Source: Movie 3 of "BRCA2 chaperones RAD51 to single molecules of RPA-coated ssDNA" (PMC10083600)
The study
The authors use purified human proteins and single DNA molecules, with no cells, to watch RAD51 assemble on single-stranded DNA (ssDNA), and test how RPA, an ssDNA-binding protein, and BRCA2 affect this.

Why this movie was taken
It is the with-RPA condition, paired with a movie made without RPA. The caption does not mention BRCA2. One gapped lambda DNA molecule is attached by both ends to a PEG-coated flow cell and imaged by TIRF microscopy. It has an 8,155-nt ssDNA gap flanked by 21,080 and 24,590 bp of double-stranded DNA (dsDNA). Red: SYTOX Orange, which stains dsDNA only. Green: fluorescein-labelled RAD51 (100 nM by the methods), injected in binding buffer. The salt and divalent cation in this buffer affect SYTOX Orange binding. RPA itself is not labelled. Single panel; printed clock 0 to 580 s, 30 frames, about 20 s apart. No scale bar in the frames shown; which end is which is not stated.

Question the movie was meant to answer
When RPA is present, does RAD51 signal appear on the DNA, and if so when, where and in what pattern?

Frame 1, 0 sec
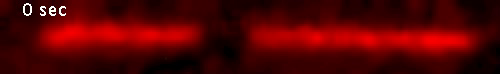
The system is a single DNA molecule, tethered at both ends, that offers RAD51 a choice between a long ssDNA gap and the duplex on either side. RAD51 is the recombinase that forms helical filaments on ssDNA for homology search and strand exchange. Other work shows that it nucleates in a rate-limiting step, from a small species, and then grows (PMC7941204), and that it also binds dsDNA. RPA binds ssDNA more tightly than RAD51 does, and RAD51 alone competes poorly with it (PMC7615647), so RAD51 nuclei must displace it or exploit its brief local release. In cells, mediators such as BRCA2 help with this step; the caption mentions none here. The experiment asks whether RAD51 can load on its own despite RPA, and whether it favours the gap, the junctions or the duplex.

At 0 s, the molecule is intact and extended: SYTOX Orange marks two duplex arms in line, separated by a dark interval, about 13% of the molecule's length, where the dye has no duplex to bind. The longer arm is probably the 24,590-bp one, although the arms measure about 1.4 to 1, more unequal than the stated lengths predict. The fluorescein channel is completely blank in this frame, without even background, so it says nothing about whether RAD51 is present or bound. RPA presumably coats the gap, but being unlabelled, it cannot be confirmed from this frame.

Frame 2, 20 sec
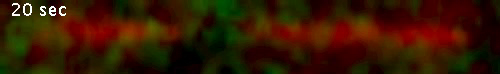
RAD51 has probably just reached the DNA with its binding buffer, but it has not visibly assembled on it. Fluorescein signal now appears as a weak, patchy haze that is not centred on the molecule and, around the gap, is strongest beside the DNA. This fits free or briefly surface-bound RAD51, though weak signal at this contrast is hard to separate from noise. The faint patches in the gap and on the arms are no stronger than this background, so they do not count as nuclei.

Both duplex arms have lost roughly half of their SYTOX Orange signal, patchily along their whole length. The buffer's salt and divalent cation probably weaken dye binding; displacement by RAD51 is less likely, because RAD51 does not gather along the arms here, and in the paired movie without RPA the arms also lose their dye while RAD51 goes to the gap. The arms remain in line with the dark gap between them, so the tether appears intact.

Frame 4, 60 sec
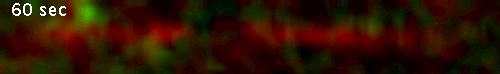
RAD51 still has no stable foothold on the DNA a minute in. The gap stays as dark in fluorescein as its surroundings, and the faint patches over the arms do not persist in place. The one distinct RAD51 spot, at 60 s, lies beside the outer part of the shorter arm, off the DNA axis. It is probably protein stuck to the surface or passing near it, though a nucleus on a fluctuating duplex cannot be excluded unless it stays off-axis. The empty gap is already informative: in the paired movie without RPA, RAD51 spreads across most of the gap by 24 s. RAD51 is therefore probably being held off the ssDNA here, as expected if RPA occupies it, provided both flow cells received RAD51 equally fast.

The duplex remains sparsely stained by SYTOX Orange, and its bright stretches shift between frames: the shorter arm's outer end brightens again at 40 s, whereas the longer arm's outer end is faint by 60 s. This is probably low dye occupancy or DNA motion, with no matching RAD51 gain to suggest displacement.

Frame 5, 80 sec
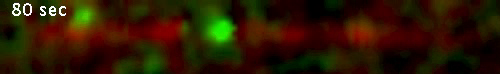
RAD51 now appears in the ssDNA gap: one compact, intense fluorescein spot lies on the DNA axis near mid-gap, where there was only background at 60 s. It is far brighter than the patchy haze, so it is the first credible candidate for a RAD51 nucleus. If RPA coats the gap, RAD51 probably seized a stretch that RPA briefly exposed. Its arrival within one 20 s interval could mean that an oligomer bound from solution, or that a nucleus formed and grew quickly between frames; the sampling cannot separate these. The rest of the gap remains unfilled, so this is local assembly rather than a continuous filament, unlike the paired molecule without RPA, where RAD51 spans the gap by this time. A RAD51 aggregate on the surface beneath the gap is still possible.

The spot beside the shorter arm is somewhat brighter than at 60 s and still off-axis in nearly the same place, which strengthens the case for surface-stuck protein. The duplex arms show no comparable RAD51 focus on their axis.

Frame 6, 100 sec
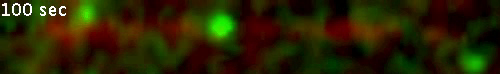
The RAD51 assembly in the gap holds for a second frame: it stays compact, bright and between the SYTOX-stained arms, so it was not a passing particle. A stably bound cluster or short filament on the ssDNA would behave this way, with protomers either staying bound or being replaced as fast as they leave. It has not visibly spread toward either junction. If RPA covers the neighbouring ssDNA, it probably limits this extension, but the blurred spot covers about a third of the gap, so a filament of one or two kilobases could be hidden inside it.

Persistence alone does not exclude a surface aggregate, because the off-axis spot beside the shorter arm also persists. A new RAD51 spot has landed off-axis near the longer arm's outer end, so nonspecific capture continues. The gap spot's position on the DNA axis therefore remains the main evidence for ssDNA binding. The duplex still shows only patchy SYTOX Orange, with no comparable RAD51 focus.

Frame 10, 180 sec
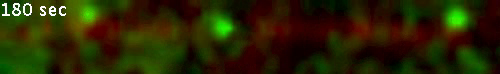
The RAD51 assembly in the gap is holding but not growing. It stays a single compact, round focus between the duplex arms through 180 s, now 100 s after it appeared, and has dimmed by about a fifth since 100 s. Any RAD51 joining it is therefore outweighed by dissociation or by fluorescein bleaching; the deposit beside the shorter arm hardly dims over the same interval, so bleaching alone is not an obvious explanation. No second focus has appeared in the gap. In the paired movie without RPA, RAD51 lines the whole gap by this time, so one stalled focus fits RPA limiting both new nucleation and spreading, although RPA is unlabelled and each condition is one molecule.

Off-axis RAD51 behaves differently from spot to spot: the one beside the shorter arm persists, while the one near the longer arm's outer end weakens. A new focus, about as bright as the gap focus, lands near that same end by 180 s, on the other side of the DNA axis. It is probably surface-bound, and shows that a bright RAD51 cluster can arrive within 20 s without visible growth, so the gap focus may also have bound preassembled.

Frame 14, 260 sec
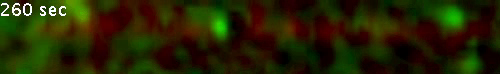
RAD51 in the gap has stalled as a single assembly: the focus is still there at 260 s, three minutes after it appeared, with no second focus in the gap and no continuous signal toward either junction. It keeps fading slowly and now carries roughly two thirds of its initial signal, so there is no net RAD51 gain; bleaching or slow loss of protomers could do this. It dips at 220 s and recovers by 240 s. The off-axis RAD51 beside the shorter arm dips too, but the new deposit near the longer arm's outer end does not, so the cause could be local noise or focus rather than a change in illumination; exchange of RAD51 cannot be read from it. Its narrowing at 260 s leaves it elongated across the DNA axis, the wrong direction for filament growth. Its slight shift toward the shorter arm is shared by the off-axis spots, so it is probably drift, not sliding.

RPA restricting nucleation and extension remains a plausible explanation. The duplex still carries no distinct on-axis RAD51 focus, while surface-stuck RAD51 persists near the longer arm's outer end, so durability alone still does not prove ssDNA binding.

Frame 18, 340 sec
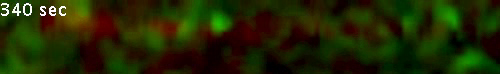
RAD51 in the gap remains a single stalled assembly, now 260 s after it appeared. The focus is rounder again from 280 s and holds its place, so the narrow shape at 260 s was flicker and not a lasting change in the complex. It shows no gain in brightness over the interval and no spread toward either junction. Faint RAD51 signal recurs from 300 s at the shorter arm's junction, centred just on the duplex side of the gap; at 340 s it is the strongest patch outside the established spots. It changes shape from frame to frame, and an equally faint patch recurs off the DNA axis beside the same arm, so this is a candidate for weak RAD51 binding at the junction, not an established nucleus.

Off the DNA axis, one RAD51 deposit near the longer arm's outer end looks broader at 300 and 320 s and brightest at 320 s, then returns to its earlier level by 340 s, so it gives no evidence of lasting capture. RAD51 haze is still present, so free RAD51 has probably not run out while the gap focus fails to grow.

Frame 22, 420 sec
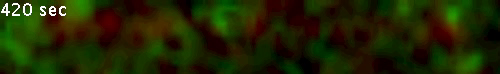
RAD51 in the gap remains a single assembly that neither spreads nor gains a partner. Its focus dims at 360 s, is compact at the same place between the duplex arms through 400 s, 320 s after it appeared, then becomes broad and ragged at 420 s with about half the signal of the previous frame. One deposit near the longer arm's outer end also dims between 400 and 420 s, but its neighbour and the deposit beside the shorter arm do not, so a common illumination change does not explain it. Local focus, noise, or real loss of RAD51 remain possible, and this frame alone cannot choose between them.

The faint RAD51 signal at the shorter arm's junction is visible again at 360 s but weak at 380 to 420 s, so it gives no evidence of a stable second nucleus. RAD51 haze has not fallen by 420 s, so free RAD51 is probably still available. RPA limiting access to ssDNA remains plausible, and the duplex still shows no stable on-axis RAD51 focus.

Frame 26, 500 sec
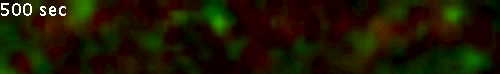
RAD51 did not leave the gap for good: its focus is compact and bright again at 440 s, ragged at 460 s, then distinct at 480 and 500 s, in the same place between the duplex arms. Full loss and rebinding at one site is unlikely, so the dimming at 420 s was probably mostly flicker. The assembly has now lasted 420 s without growth, at about half its initial signal. Its oblique elongation at 500 s runs largely across the DNA axis, so it is not evidence of filament extension. The RAD51 haze falls clearly after 420 s while the gap focus does not, as expected if free RAD51 is running down while bound RAD51 stays; lack of growth from here on is weaker evidence for a block by RPA.

Faint RAD51 signal recurs at the shorter arm's junction, strongest at 480 s, but changes shape and weakens by 500 s. Weak binding there is possible; a stable second nucleus is not shown. SYTOX Orange briefly traces much of the longer arm at 440 s, so that duplex is still extended, with no lasting on-axis RAD51. Off-axis RAD51 persists too, so long retention still cannot separate ssDNA binding from surface capture.

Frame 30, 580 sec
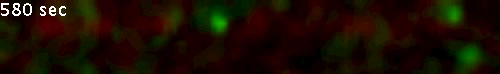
RAD51 ends the movie as one confined assembly in the gap, not a continuous filament. The focus is still there at 580 s, 500 s after it appeared, compact and at about half its initial signal. Its broader shapes at 540 and 560 s run mainly across the DNA axis and reverse, so they do not show filament growth. It lies near mid-gap, slightly closer to the shorter arm's junction, so it did not end up at a ss-dsDNA boundary. The RAD51 haze has almost vanished by 580 s while the focus remains, which fits retained protein rather than rapid exchange with free RAD51.

Faint RAD51 signal recurs at the shorter arm's junction, strongest at 560 s and weak again at 580 s. This could be weak binding, but it still does not qualify as a stable second nucleus. The duplex arms gain no lasting on-axis focus. Off-axis RAD51 beside the shorter arm fades by 560–580 s, probably through release or bleaching, while the pair near the longer arm's outer end persists.

So RAD51 probably can reach the gap with RPA present, but locally and without filling it, whereas in the paired movie without RPA it lines the gap from early on. One molecule per condition cannot exclude surface capture or chance.

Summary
RAD51 must nucleate on ssDNA before it can grow into a recombinase filament, and other work shows that RPA outcompetes it for the sites it needs (PMC7615647). At 0 s the tethered molecule shows two SYTOX-stained arms and a dark gap; the fluorescein channel is blank, so RAD51 cannot be judged yet. By 20 s RAD51 has probably arrived as patchy haze while the duplex loses about half its stain, probably because the buffer weakens dye binding.

The gap stays empty of distinct RAD51 through 60 s. At 80 s a bright RAD51 focus appears near mid-gap within one frame interval. It probably landed on ssDNA briefly exposed by RPA. It then neither spreads nor brightens: it fades slowly to about half its initial signal, is barely recognisable at 420 and 460 s, and remains at 580 s. Bleaching or slow RAD51 loss could explain the fading, since off-axis deposits also dim. Off-axis RAD51 beside both arms is probably surface-stuck. The haze falls after 420 s, so the failure to grow is most informative before then.

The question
Yes: with RPA reported present, RAD51 signal appears in the ssDNA gap at 80 s, as one compact focus that persists or recurs in place until 580 s. The gap never fills continuously, and the duplex arms gain no lasting, distinct focus. The movie shows when, where and in what pattern clearly for this molecule (0, 80, 180 and 580 s; 420 and 460 s are the weak frames). In the paired movie without RPA, RAD51 covers most of the gap by 24 s, spans it by about 72 s and stays to 384 s, so delayed, local loading here fits RPA restricting both nucleation and spreading. Other single-molecule work also found RAD51 nucleation strongly suppressed by RPA (0.277 to 0.003 nuclei per kilonucleotide per minute, at lower RAD51; PMC7615647). What remains open is that surface foci persist too, so ssDNA binding is probable, not proven; unlabelled RPA cannot be seen; and each condition is one molecule.

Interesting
1. The gap focus is at its brightest when first seen, then stalls, and similarly bright RAD51 lands off-axis by 180 s. RAD51 may arrive as preassembled oligomers; moderate-to-low confidence. It also outlasts the roughly 27 s dwell reported for RAD51 clusters without BRCA2 (PMC7615647), which could mean a more stable assembly, different conditions or a surface aggregate. Faster imaging and calibrated fluorescein step counting would separate one-step arrival from rapid growth.

2. Faint RAD51 signal recurs at the shorter arm's junction, centred just on the duplex side, from 300 s and strongest at 340, 480 and 560 s. Averaged over those minutes it is the strongest on-axis patch apart from the gap focus, so RAD51 might bind weakly at the ss-dsDNA boundary; low confidence, as an equally faint patch recurs off the DNA. Compare event rates and dwell times at junctions with off-DNA areas, varying labelled RPA.

3. The duplex arms make up about 87% of the molecule's length and gain no stable RAD51 focus, while the gap gains one. This suggests ssDNA preference, which the paired movie supports strongly by filling only the gap; with RPA present, confidence is low, because one event could fall in the gap by chance. Count foci per kilobase across many molecules, with and without RPA and with a fully duplex control.

